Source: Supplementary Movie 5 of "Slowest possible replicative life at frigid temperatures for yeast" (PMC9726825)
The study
The authors keep budding yeast (Saccharomyces cerevisiae, W303 background) at tightly controlled low temperatures and follow single cells for weeks to months, asking how the cell cycle, cell growth and survival are affected by cold, reactive oxygen species and the speed of gene expression.

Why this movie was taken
It follows one cell of the cell-cycle marker strain at 1 °C, held at that temperature for 12 days before imaging began. Single panel: brightfield merged with two fluorescence channels. Green is H2B-GFP (histone, marks DNA; its level is a proxy for DNA amount). Red is Whi5-mCherry (a regulator of the G1-to-S transition; its move from nucleus to cytoplasm is used as the marker of leaving G1). Wide-field epifluorescence. The legend says one snapshot every four days; the 11 frames are labelled from day 12 to day 63, so the spacing may not be perfectly even. Scale bar 3 µm. Added glutathione is not stated for this cell.

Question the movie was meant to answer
What happens to the cell's size and shape, its DNA and its Whi5 signal over weeks at 1 °C, and when?

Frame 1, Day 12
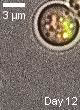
This budding yeast cell has spent 12 days at 1 °C and appears to be sitting in G1: it is round, about 5.5 µm across, and has no visible bud. It touches a neighbour whose edge is just in view. H2B-GFP packs into a single mass against one side of the cell, so the DNA lies in one undivided nucleus, probably pushed aside by a large vacuole. The nuclear signal leans toward yellow, which suggests that Whi5-mCherry overlaps the histone there, as expected before Start. A weaker warm haze spreads beyond the nucleus, and because brightfield is merged in, I can't tell how much of it is cytoplasmic Whi5 or autofluorescence.

In G1, nuclear Whi5 holds back the SBF transcription factor. As a cell grows, Cln-Cdk1 activity phosphorylates Whi5 and drives it out of the nucleus, releasing the genes for budding and DNA replication. At normal temperatures the whole cycle takes about 90 minutes. At 1 °C, transcription, translation and membrane delivery should all be drastically slowed, while reactive oxygen species may do damage in the meantime. The test is whether this cell can still grow, export Whi5, copy its DNA, bud and divide, or whether it stalls or dies first.

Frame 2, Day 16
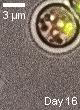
The cell is still in G1 after four more days: it has no bud, and H2B-GFP still marks one undivided nucleus on the side near its neighbour. The nuclear signal keeps its yellow cast, so Whi5 probably remains there with the DNA, and Start has not visibly been passed. A normal culture could have completed dozens of cycles in this time.

The cell may have grown slightly, from about 5.6 to 5.9 µm across, but its thicker dark rim points to a focus change that could account for much of that. If real, the gain means that synthesis and wall expansion continue, only extremely slowly.

The histone mass looks rounder and more compact, which fits a nucleus turned or brought into better focus as well as one that has moved; it is not evidence of changed DNA content. The cytoplasm shows coarser dark and bright bodies, possibly vacuoles and lipid droplets, though focus again contributes. The intact outline and confined histone give no sign of lysis.

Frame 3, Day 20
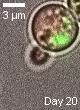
The cell has passed Start and is building a bud, so its G1 ended between days 16 and 20. H2B-GFP has lost its yellow cast and now looks plain green, as expected if Whi5-mCherry has left the nucleus. The reddish haze elsewhere may include that exported Whi5, though vacuolar autofluorescence could contribute. Once Whi5 is phosphorylated and exported, SBF can switch on the G1/S genes, including the cyclins that support budding and replication.

The bud, on the side away from the neighbour, is already about 2.6 µm across, so polarized secretion and wall synthesis still work at 1 °C. The mother has also widened to about 6.3 µm, making the earlier hint of growth more credible.

The DNA remains one mass in the mother, with none visible in the bud. It now lies nearer the bud side and looks broader, which fits S phase or G2, but focus or nuclear rotation could also enlarge it, so replication isn't established.

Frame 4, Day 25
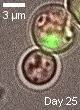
The cell is now putting its growth into the bud, which has widened from about 2.6 to 4.7 µm in five days. For a rough sphere that is around a sixfold gain in volume, too much to be explained by the change in focus. The mother shows no clear growth, as expected if secretory vesicles are delivered along actin cables to the bud, where new membrane and wall are added. Dark and bright bodies fill the bud, probably inherited or newly formed vacuoles and lipid droplets.

H2B-GFP still marks one undivided nucleus in the mother, now close to the bud neck, with none visible in the bud. In budding yeast, cytoplasmic microtubules and motors draw the nucleus there before anaphase, so this fits S/G2 or early mitosis. The histone mass stays broad and bright, but replication remains unproven by eye. The nucleus lacks the yellow cast, so Whi5 probably remains excluded. Bud growth has therefore run ahead of nuclear division.

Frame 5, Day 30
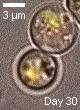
The cell has divided its nucleus and appears to have left mitosis between days 25 and 30. H2B-GFP now marks two separate masses, one in the outer half of the bud and one in the half of the mother away from the neck, as expected after an elongating anaphase spindle pushes the sister chromosome sets apart through the neck. Each mass carries about half the signal of the single one before, which fits shared DNA, though focus and display scaling also affect brightness. This makes replication before the split very likely, which the earlier frames couldn't establish.

Whi5-mCherry again overlaps the histone in both nuclei, more strongly in the bud, although autofluorescence may contribute. After anaphase, falling Cdk1 activity and Cdc14 phosphatase normally let Whi5 re-enter, resetting the G1 brake. Budding to nuclear division thus took roughly 5 to 14 days.

The bud kept taking the growth: it widened from about 4.7 to 5.3 µm, roughly half again its volume, while the mother stayed near 6.3 µm. The two cells still touch, so completed cytokinesis can't be judged.

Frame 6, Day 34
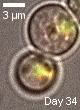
Both cells now look like separate G1 cells: each keeps one H2B-GFP mass, and neither has a new bud four days after nuclear division was first seen. The nuclei have left the positions they held just after the split. The mother's has shifted along the periphery toward the older neighbour, and the daughter's has moved from its outer side past its centre. That fits a disassembled anaphase spindle, leaving each nucleus to be repositioned by cytoplasmic microtubules or pushed by vacuoles, though cell rotation could do the same.

Whi5-mCherry overlaps the histone in both nuclei, about as strongly relative to H2B-GFP as on days 12 and 16, so the G1 brake is probably on in both. In the daughter the brightest Whi5-channel spot sits slightly beside the DNA, which could be autofluorescence or movement between exposures.

The mother seems to have resumed growth now that the bud no longer takes it: it measures about 6.7 µm after staying near 6.3 µm through budding, roughly a fifth more volume. The daughter's thicker rim indicates defocus, so its growth is uncertain. The cells remain in contact, which leaves wall separation unresolved.

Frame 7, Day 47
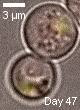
Mother and daughter both remain unbudded, but they keep growing, so biosynthesis and wall expansion have continued through this 13-day interval. The mother has widened from about 6.7 to 7.3 µm, roughly a quarter more volume if spherical. The daughter was defocused at day 34; against day 30, when its rim looked alike, it has gone from about 5.3 to 6.1 µm, roughly half again the volume.

Each cell keeps one H2B-GFP mass, so neither has divided its nucleus again. The daughter's nucleus now lies at the side away from the mother, beside a large smooth compartment, probably a vacuole that has pushed it there. Histone and Whi5 signals have both fallen by about half, in both cells together. That shared drop points to focus, exposure, display scaling or bleaching rather than to one cell's biology, and it doesn't show DNA loss.

Relative to the histone, Whi5-mCherry is as nuclear as before in both mother and daughter, which fits two cells held in G1. Intact outlines argue against lysis.

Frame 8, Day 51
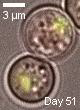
Neither cell has visibly started a new cycle. Both remain unbudded with one H2B-GFP mass each, now about three weeks after the divided nuclei were first seen. The histone signal is brighter again in both cells at once, so the dimming at day 47 was reversible and probably an effect of focus, exposure or display rather than lasting bleaching or dilution; this rise doesn't show replication either.

The daughter's nucleus has moved inward from the wall, and Whi5-mCherry still peaks on it. The mother's nucleus stays near the older neighbour and also keeps a clear Whi5 peak, somewhat weaker relative to the histone than at day 47. The G1 brake therefore appears to be on in both.

The daughter's large smooth compartment is no longer apparent, and small dark and bright bodies occupy that side. Its vacuole may have fragmented or shifted, freeing space for the nucleus, though a different focal plane could give the same view. The mother's rim contrast has reversed with focus, so its narrower look isn't reliable shrinkage; the daughter's growth is at most slight.

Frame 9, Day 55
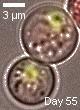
Mother and daughter remain unbudded, each with one H2B-GFP mass, so neither has visibly entered another cycle about 25 days after the divided nuclei were first seen. Both may still be enlarging: over the eight days since day 47 the mother's outline has gone from about 7.3 to 7.6 µm, supporting the view that the narrower look at day 51 was focus, and the daughter's from about 6.1 to 6.3 µm. Each gain is near a tenth of the volume, close to the limit of what these outlines can show.

The daughter's nucleus has shifted toward the mother, and the mother's lies slightly farther from the older neighbour; vacuole movement or cell rotation could explain both. Whi5-mCherry still peaks on the histone in both cells, consistent with nuclear Whi5 holding them in G1. The dark spot in the mother's nuclear region is probably an overlying refractile body, not DNA loss.

The older neighbour now gives a strong mCherry-channel signal throughout its visible part. That is unlike nuclear Whi5 and probably reflects autofluorescence from a dying or dead cell, though its death isn't proven. The pair shows no such change.

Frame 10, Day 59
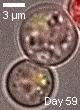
Mother and daughter remain unbudded with one nucleus each, so neither has visibly begun another cycle about 29 days after nuclear division was first seen. The mother still appears to be growing slowly, from about 7.6 to 7.9 µm across, while the daughter, at about 6.3 µm, has barely changed in these four days.

The histone signal has dropped in both cells together, to roughly half, as it did at day 47. A shared drop is better explained by focus, exposure or display than by either nucleus alone, so it shows no DNA loss. Whi5-mCherry still peaks on the histone in both, so neither nucleus shows export. In the daughter, whose nucleus has shifted toward its side wall, Whi5 is strong relative to the histone, though local autofluorescence could add to it. The mother's nucleus has moved away from the older neighbour. A rounded compartment, possibly a vacuole, now lies near its contact with the daughter; shifting organelles may have moved the nucleus.

The older neighbour's mCherry-channel signal is stronger still, adding to the case that it is dying or dead, whereas the pair keeps intact outlines and localized nuclear signals.

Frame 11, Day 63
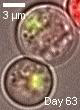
Mother and daughter end the movie unbudded with one nucleus each, about 33 days after nuclear division was first seen, and neither has visibly passed Start. H2B-GFP is bright again in both, so the shared dimness at day 59 was not DNA loss. The mother's nucleus lies beside the wall away from the older neighbour. Its Whi5-mCherry is lower relative to the histone than before, about half the usual ratio, but still peaks on the DNA, unlike day 20, when the nuclear peak had vanished and a bud was present. The cytoplasm's signal above background has not clearly risen, and it is warmest toward the bright neighbour, whose glow probably spills over. Partial Whi5 export is possible, but a weaker Whi5 pool or a change in focus would look the same.

The daughter's Whi5 clearly remains nuclear. At roughly 8 µm, the mother far exceeds the 6 µm or so at which it first budded, so size alone doesn't seem to trigger Start; Cln synthesis or accumulated damage may limit it. Reversed rim contrast makes the mother's recent growth uncertain. Both outlines stay intact while the older neighbour's signal remains intense.

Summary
At 1 °C this yeast cell completed the visible steps of one budding and nuclear division cycle, then mother and daughter spent weeks unbudded. In G1, nuclear Whi5 restrains SBF-driven transcription; its export allows the G1/S genes to switch on. On days 12 and 16 the round cell kept one nucleus, with Whi5 overlapping H2B-GFP. By day 20 the nuclear Whi5 peak had vanished, although the histone was as bright as before, and a bud had formed. Growth then went mainly into the bud, which reached about 4.7 µm by day 25 and 5.3 µm by day 30 while the mother stayed near 6.3 µm. The undivided nucleus sat near the neck on day 25, as it normally does before anaphase.

By day 30 mother and bud each held a histone mass, and Whi5 had returned to both nuclei. Neither cell budded again by day 63, and both kept a nuclear Whi5 peak, though the mother's was weaker at the end. Both nevertheless kept enlarging: the mother from about 6.3 to roughly 8 µm, the daughter from about 5.3 to 6.4 µm. Biosynthesis therefore outlasted visible cycling. Both outlines stayed intact, but completed cytokinesis and continued viability weren't tested.

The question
The movie answers this largely. Shape and nuclear division are clear: the bud appears between days 16 and 20, enlarges through day 30, and two nuclei are present by day 30. Budding to nuclear division therefore took about 5–14 days. In the companion movie at 5 °C, one cell went from a new bud to Whi5 back in the nucleus in about a day. Later growth is seen in both cells, each coming close to or reaching twice its day-30 volume; the mother's final size is less certain because its rim contrast reversed.

DNA amount is unresolved. Two nuclei imply earlier replication, and the histone signal split roughly in half at division, but it showed no doubling beforehand. Brightness also rose and fell in both cells together, and the brightest early nuclei are partly clipped, so S phase can't be timed. Whi5 is clearer: nuclear at days 12–16, absent from the nucleus at days 20–25, and back by day 30. From then on it stays nuclear in both cells. Only the mother at day 63 shows a partial fall, which is not the complete loss seen at day 20.

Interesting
The mother grew well beyond the 6 µm or so at which it first budded, roughly doubling in volume, with Whi5 still nuclear. Growth and Start may uncouple in prolonged cold, perhaps through low Cln3, persistent Whi5 or damage. Size itself could add to the delay: yeast that overgrow in a G1 arrest at warm temperature later pass Start slowly [PMC6386581], though those cells were much larger. The enlargement is fairly certain; the cause is not. Z-stacks with Cln3 and Whi5 quantification, inducible *CLN3* and rewarming would test this.

Mother and daughter grew by similar proportions after division, so the mother's larger gain may simply follow from its larger size. At normal temperatures growth rate is at first proportional to cell volume [PMC6386581], and the same rule might persist in slow motion here. Swollen vacuoles could account for some of the volume. This is one pair with outlines good to about a tenth of the volume. Vacuole and ribosome markers, with dry-mass imaging of many pairs, would test it.

The older neighbour turns bright throughout in the mCherry channel by day 55 and more so later, while the touching pair stays intact. This could mean that survival depends on cell history or individual oxidative damage. The change is clear; death is only probable, and the visible part of the cell shows no collapse like that of the bursting cell filmed at 5 °C. Viability and ROS dyes, an unlabelled control strain and glutathione addition would test it.

